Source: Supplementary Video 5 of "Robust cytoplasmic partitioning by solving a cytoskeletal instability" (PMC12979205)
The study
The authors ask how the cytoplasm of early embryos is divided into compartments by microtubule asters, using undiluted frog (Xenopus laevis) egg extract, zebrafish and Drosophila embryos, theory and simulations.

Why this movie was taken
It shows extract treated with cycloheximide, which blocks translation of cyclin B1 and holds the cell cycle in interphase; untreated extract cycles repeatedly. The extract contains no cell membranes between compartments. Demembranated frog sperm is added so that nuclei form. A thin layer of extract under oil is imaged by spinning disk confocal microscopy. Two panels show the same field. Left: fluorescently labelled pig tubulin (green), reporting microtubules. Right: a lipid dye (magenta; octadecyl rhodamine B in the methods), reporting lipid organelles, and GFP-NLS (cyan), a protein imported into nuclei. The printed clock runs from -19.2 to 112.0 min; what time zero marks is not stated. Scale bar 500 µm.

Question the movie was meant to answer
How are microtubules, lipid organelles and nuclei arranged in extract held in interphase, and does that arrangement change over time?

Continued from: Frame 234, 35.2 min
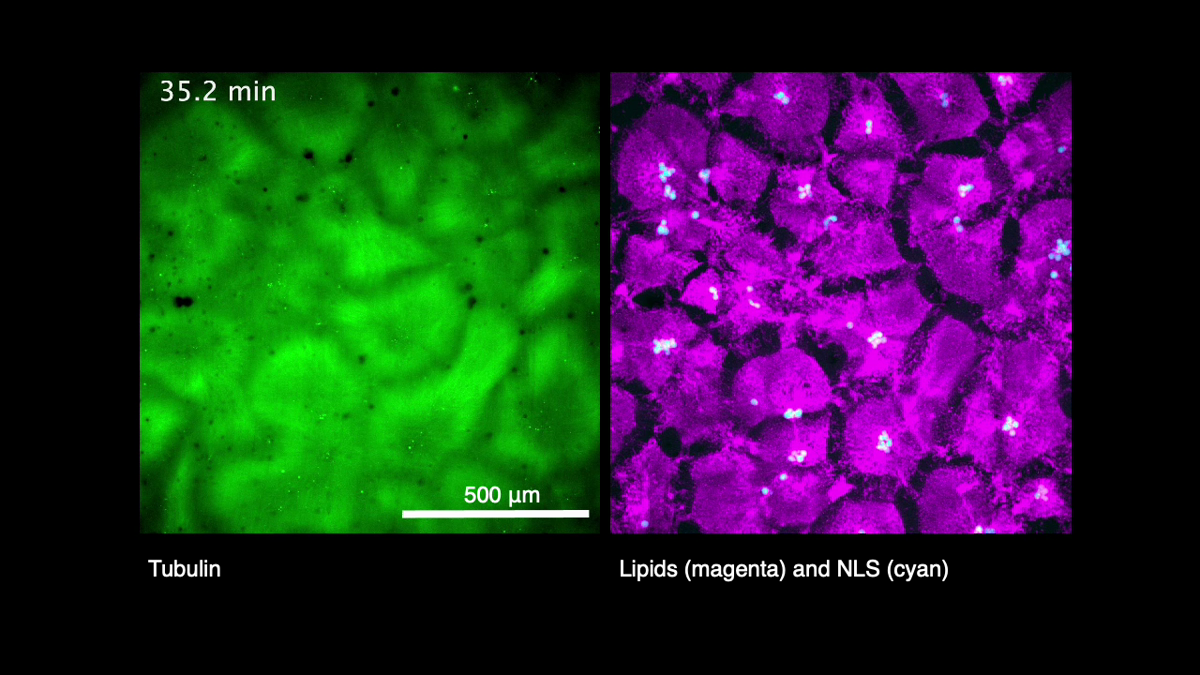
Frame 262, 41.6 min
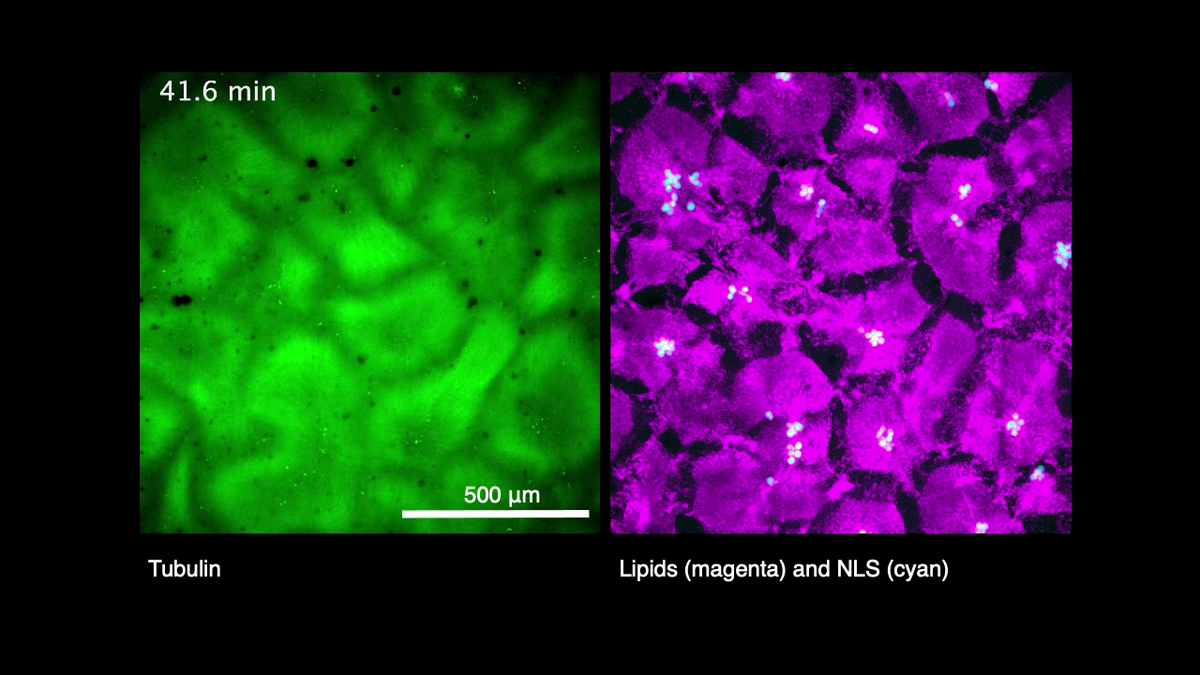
The asters keep fusing through their nuclei, now by drawing paired clusters together from both sides. In the rounded domain, the displaced cluster leaves the lower border and closes on the cluster below, cutting their separation from about 115 to 65 µm, while a straggler follows along the domain's edge and another nucleus joins the lower group. Lipid fills in around the former strand, although the domain's main lipid body still barely moves.

To the left of centre, two small groups in neighbouring territories approach from about 105 to 40 µm apart as the gap between them fills with lipid. At upper left, three small groups close in on the larger cluster but are still separate from it. Near the top, another cluster moves nearly 60 µm outward and reaches the field edge. This mixture of directions, mostly toward local partners, fits dynein pulling along shared microtubules better than bulk flow.

Tubulin patches regain clearer edges, and they are brightest away from the nuclei, toward territory margins. One now appears continuous from the rounded domain toward the lower cluster, supporting a microtubule bridge. The wide gaps at right persist, so fusion remains local.

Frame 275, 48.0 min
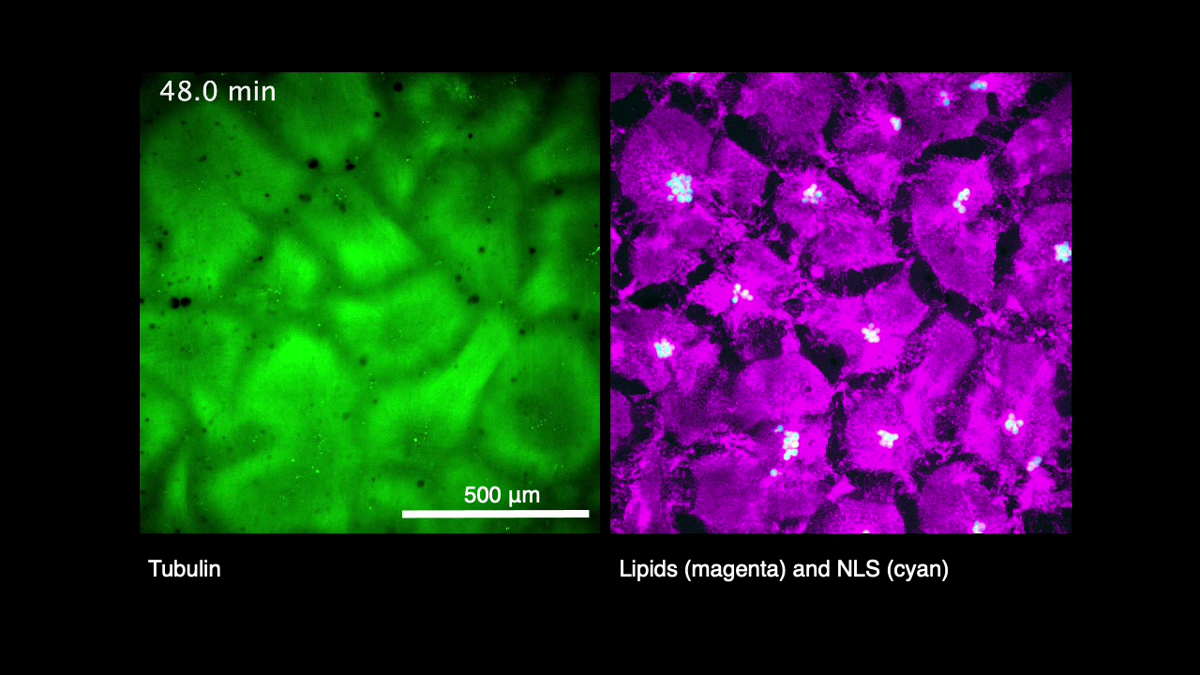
The asters complete several of the mergers they had begun, so the nuclei now share fewer centres while much of the lipid pattern stays in place. The displaced cluster from the rounded domain meets its lower neighbour by 44.8 min, forming one compact column. Both stragglers are still moving toward it, one by roughly 45 µm. The two groups in the upper central territory also join by 44.8 min, whereas the pair at upper right closes only by 48.0 min. At upper left, scattered nuclei tighten into a single large rosette. The nuclei remain distinct, so they are clustering, probably around merged centrosomes, rather than fusing.

Near the top, a small nuclear group moves about 55 µm toward its domain's right edge, then slows, perhaps drawn by the nuclei beyond. Lipids further obscure gaps at lower left, but the wide central and right gaps persist. Nuclear union therefore runs ahead of organelle mixing. GFP-NLS stays inside the nuclei, consistent with sustained interphase and no mitotic envelope breakdown.

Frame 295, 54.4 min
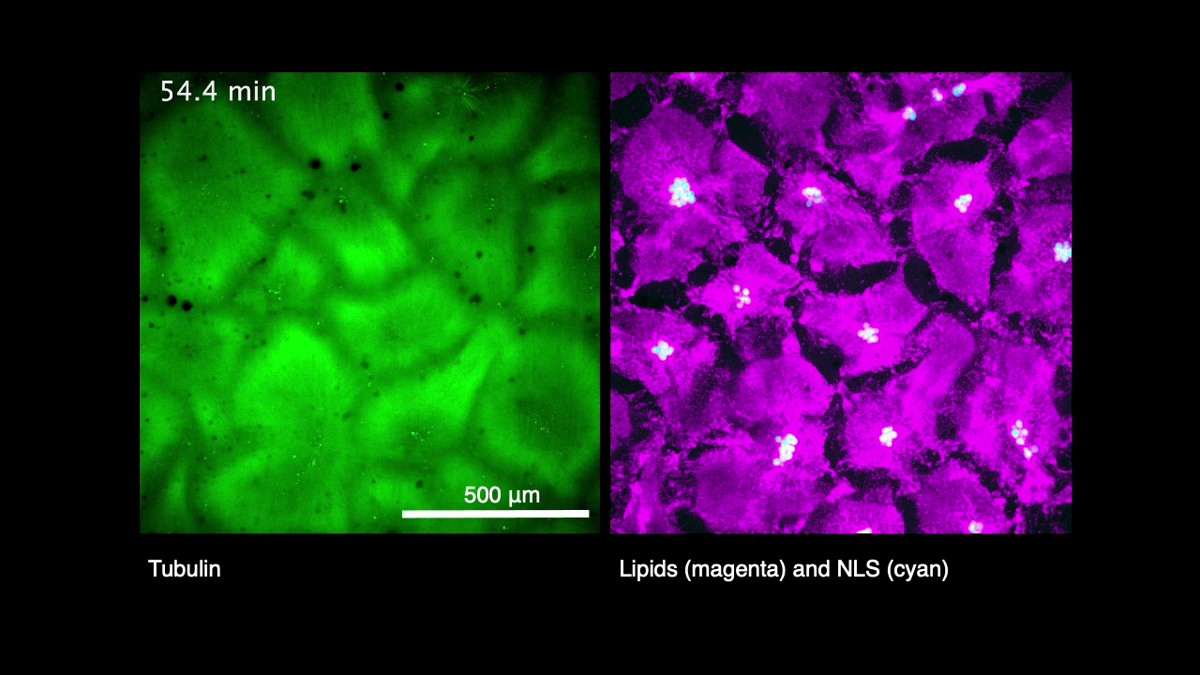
The asters continue to cluster nuclei locally, and one merger now shows a likely microtubule scaffold. Near the top, three nuclear groups converge over both time steps. The outer two each travel about 45–55 µm inward while the middle one shifts less, so the row shortens from roughly 240 to 150 µm. This supports my suggestion that the group slowing at its domain's right edge was being drawn by nuclei beyond it. Thin tubulin fibres appear where the groups are converging, fanning out beside the middle nuclei. They are probably microtubule bundles, and dynein pulling along such bundles could bring the groups together, although the motor is not visible.

At lower right, two groups approach from both sides and join into a loose chain by 54.4 min. The column at the former rounded domain absorbs its stragglers and becomes compact. The wide central and right lipid gaps barely change, and GFP-NLS stays in nuclei. Nuclear clustering therefore still outpaces organelle mixing.

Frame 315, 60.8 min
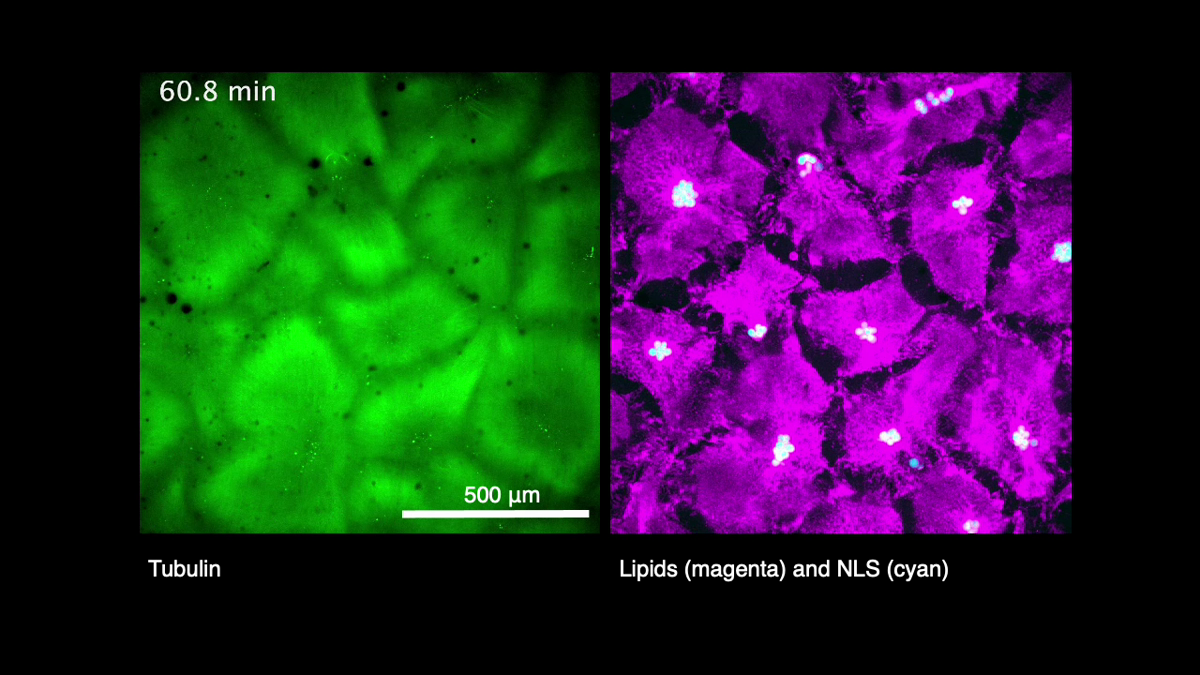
The asters are now moving whole nuclear clusters, as merged centres come under pull from farther neighbours. The upper central cluster barely shifts until 57.6 min, then travels roughly 75–80 µm (about 25 µm/min) to the top edge of its territory, while tubulin fibres become visible fanning out around it. Lipid strands radiate behind it, so it is probably still attached to its aster. The burst suggests capture by dynein-bearing structures on bridging microtubules, or release of an opposing pull.

The left-of-centre cluster moves the opposite way, about 100 µm at a steadier 16 µm/min, leaving most of its bright lipid body behind. Opposite motions past nearly stationary lipids again argue against bulk flow. The top row shortens to roughly 100 µm beside tubulin fibres, and the lower-right chain compacts. A dim GFP-NLS nucleus appears beside a lower central cluster, probably from another depth; its origin is unclear. Several clusters and the wide gaps hold.

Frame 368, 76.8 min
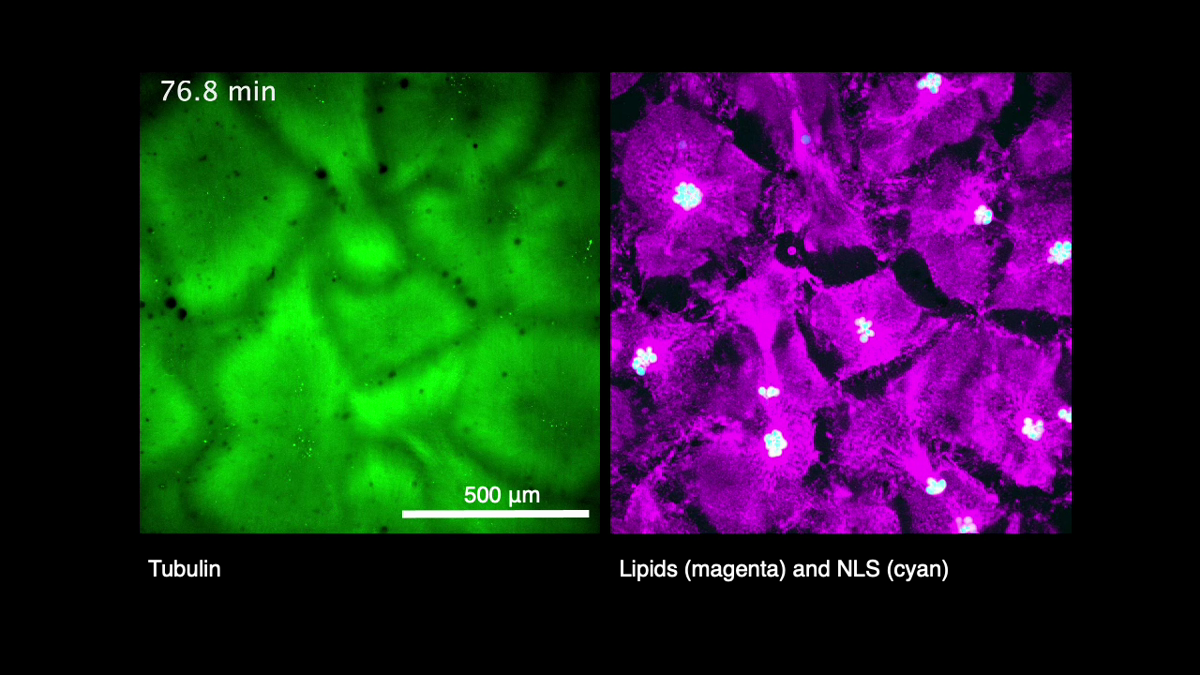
The asters now haul nuclear clusters over long distances, and their organelles increasingly follow. The left-of-centre cluster advances about 165 µm (roughly 10 µm/min), cutting its distance to the lower cluster from about 325 to 140 µm, while that partner drifts only about 25 µm. The lipid body it had left behind stretches into a narrow stream after it. The upper central cluster leaves through the top, speeding up from about 15 to 20 µm/min, and a lower-right cluster crosses its border at about 11 µm/min; both trail lipid. Near the end the row at the top, now one cluster, also reaches the field edge, the upper-right cluster starts toward the right, and the far-left one jumps about 50 µm. Tubulin-rich streaks lie near some lipid streams, so the organelles are probably carried along microtubules toward moving centrosomes, or dragged with the network.

Dim nuclei, probably at another depth, travel too: one keeps ahead of the lower-right cluster for about 170 µm to a cluster at the lower edge, and a pair moves about 145 µm toward the big upper-left cluster as it fades. Another is left behind by the upper central cluster. The central cluster stays put. One gap to its right widens, the gap above the upper-right cluster partly fills, and the gap above the centre overlaps a bright tubulin patch, so organelle-free cytoplasm here is not microtubule-free.

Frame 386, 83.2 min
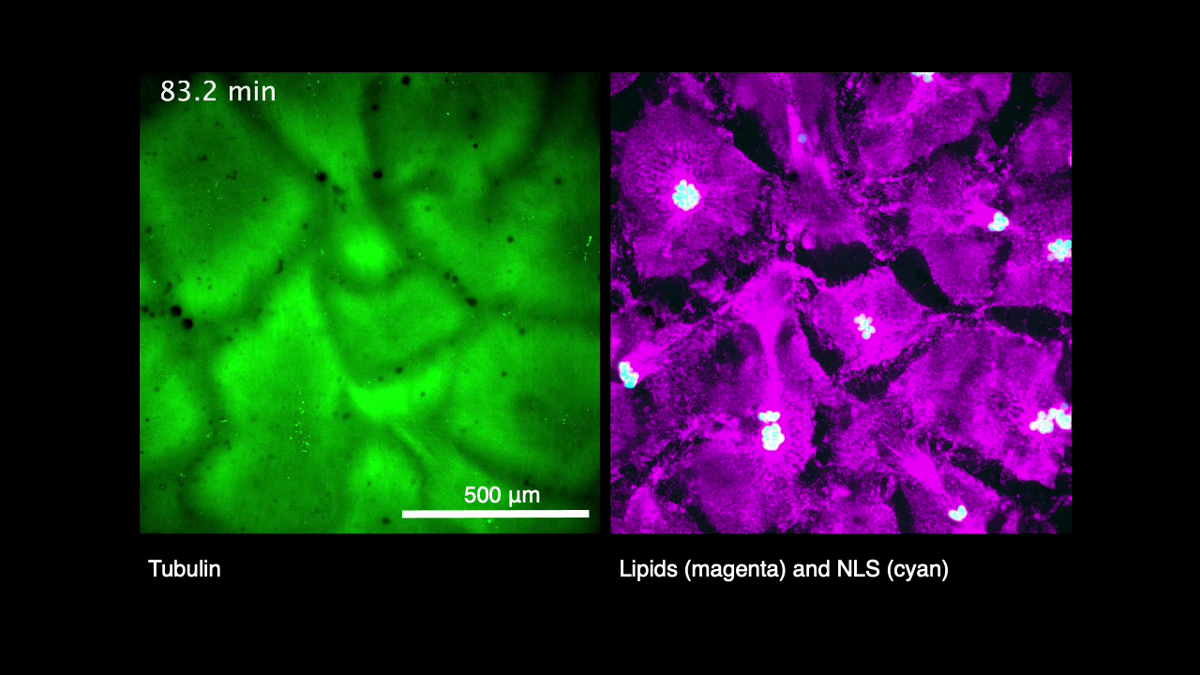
The asters keep gathering nuclei into fewer centres, and organelles now stream behind several moving clusters. The left-of-centre cluster closes on its lower partner, their separation falling from about 140 to 95 to 50 µm. It covers most of that distance at roughly 10 µm/min, while the partner shifts only about 20 µm upward. The smaller cluster is probably being reeled in along the larger aster's microtubules by dynein; its lipid stream overlies tubulin-rich cytoplasm.

At lower right, one cluster travels about 95 µm (15 µm/min) behind another that has left the field, drawing out a lipid tail. Two groups at the right edge meet, and the upper-right cluster heads toward its neighbour there. The far-left cluster moves about 60 µm, slowing from about 12 to 7 µm/min and trailing lipid strands.

Lipids fill the small pockets around the central territory, yet its nuclei stay put and its wide upper gaps hold. Intact GFP-NLS nuclei show that this remodelling proceeds without mitosis.

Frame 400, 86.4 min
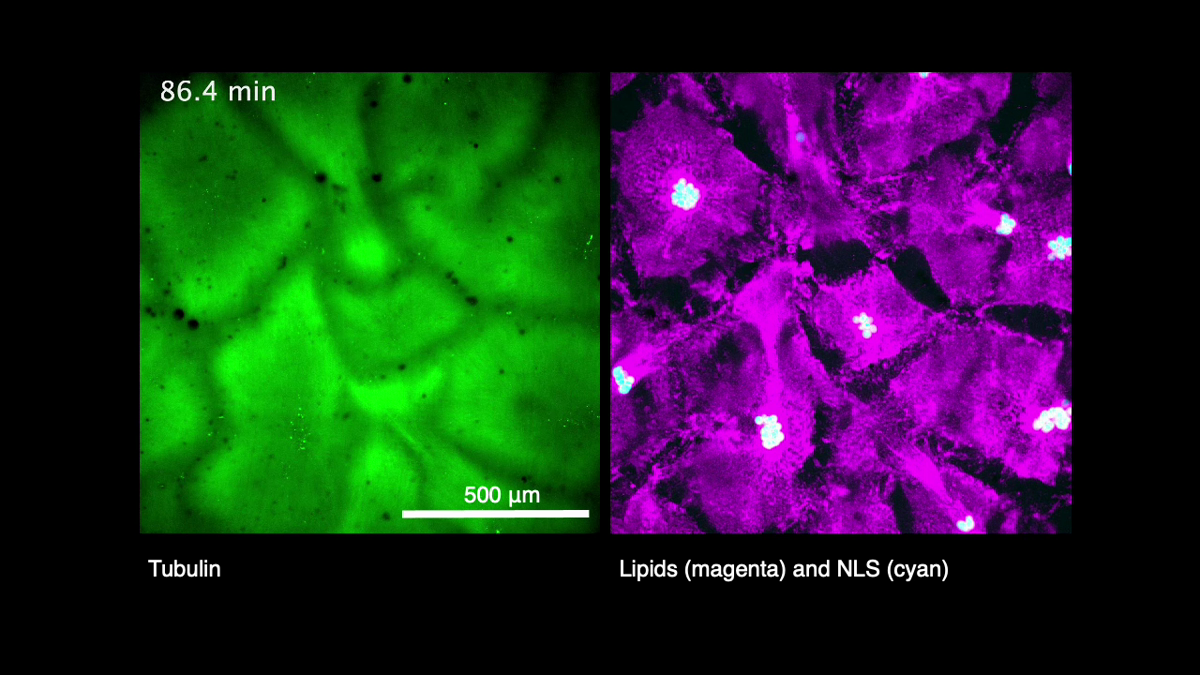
The left-of-centre cluster finishes its journey: its small group of nuclei, still separated from the lower cluster at 83.2 min, now touches it and forms one irregular assembly. About 320 µm separated the two clusters at 60.8 min, so these asters brought them together from well beyond nuclear contact, probably through dynein pulling along shared microtubules. The nuclei remain distinct. The lipid stream still links them to the bright body left upstream, so organelle delivery lags behind nuclear arrival.

Other clusters keep travelling with lipid tails. The lower-right one moves about 35 µm (roughly 11 µm/min) toward the field edge, while the far-left and upper-right clusters each move about 20 µm, the latter toward its right-edge neighbour. The lower group at the right edge also tightens. The central cluster and its wide upper gaps barely change, and the large-scale tubulin pattern is similarly steady, so clustering needs no visible wholesale rearrangement of the microtubule network. One of those gaps encloses a tubulin patch brighter than most of the field. It is probably full of microtubules that no longer carry organelles, so a wide lipid gap is not by itself a microtubule border.

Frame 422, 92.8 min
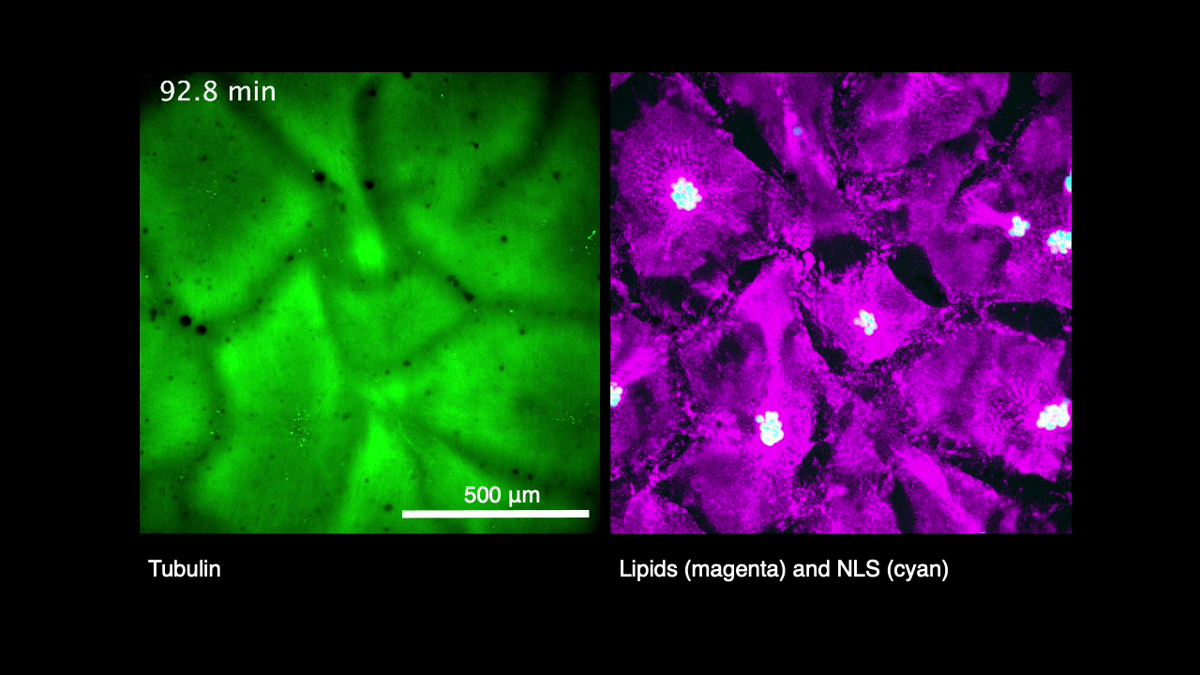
The asters are still consolidating, but with few independent centres left in view, most changes are now tightening or departure. At upper right, the travelling cluster moves about 35 µm (5–6 µm/min) and its right-edge partner shifts slightly toward it, cutting their separation from roughly 160 to 120 µm. A third group at that edge comes about 40 µm closer. This three-way convergence fits mutual dynein pulling through shared microtubules. A lipid-poor slit opens beside the travelling cluster's lipid tail, probably as its organelles are drawn away. The lower-right and topmost clusters leave the field, and the far-left one is leaving, so their fates cannot be followed.

The newly joined left-of-centre assembly and the right-edge cluster become more compact. Below the central domain, a tubulin-rich crescent collapses to a thin remnant after 89.6 min; its microtubules may have depolymerized or been drawn away with the departing lower-right aster. Local network remodelling therefore does occur, though the central nuclei and wide gaps hold.

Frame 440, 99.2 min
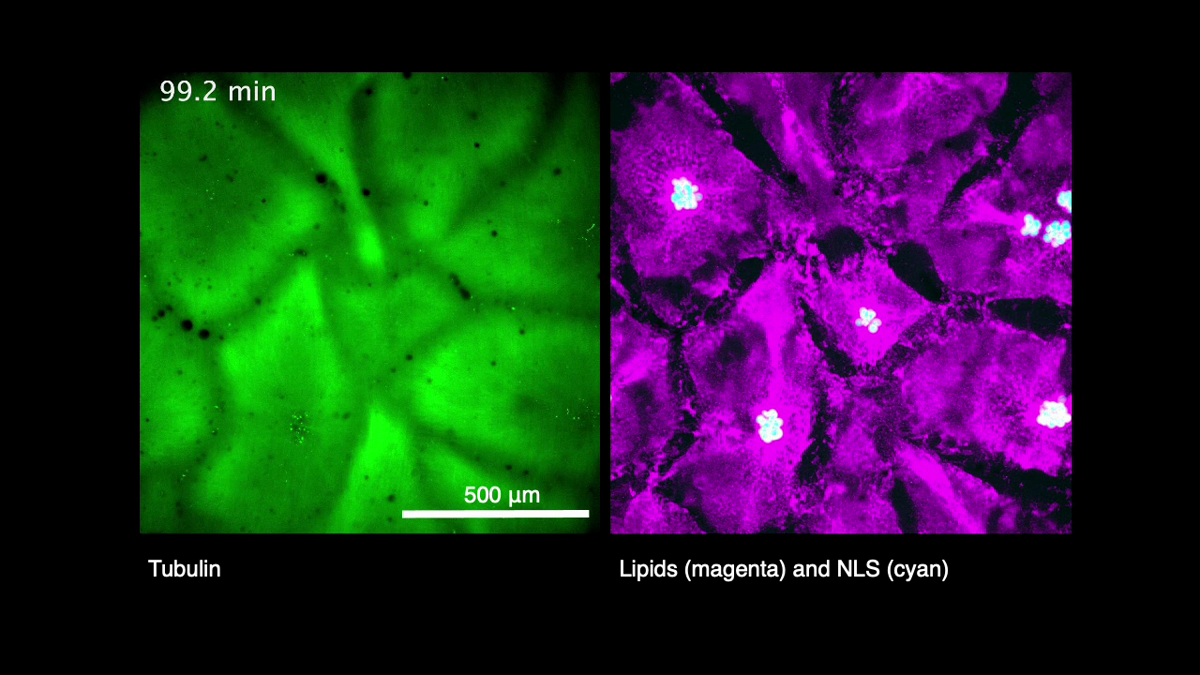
The asters at upper right keep reeling in one another's nuclei. The travelling cluster advances another 35–40 µm (about 6 µm/min), while its right-edge partner shifts upward and the third group comes down about 40 µm. The first pair's separation falls from roughly 120 to 70 µm, and the third group closes on the partner from about 160 to 95 µm. All three moving inward supports mutual pulling, probably by dynein on shared microtubules, over one-way drift. The lipid tail lengthens behind the travelling cluster, so its organelles still lag.

The last of the tubulin-rich crescent below the central domain is gone by 96.0 min, leaving tubulin-poor seams between the remaining territories. The central aster keeps its nuclei nearly in place, and its lower-right lipid border becomes straighter and clearer, so it still holds territory against its neighbours. Above it, lipid strands narrow one rounded gap, showing that borders can clear and fill at once. The far-left cluster leaves the field.

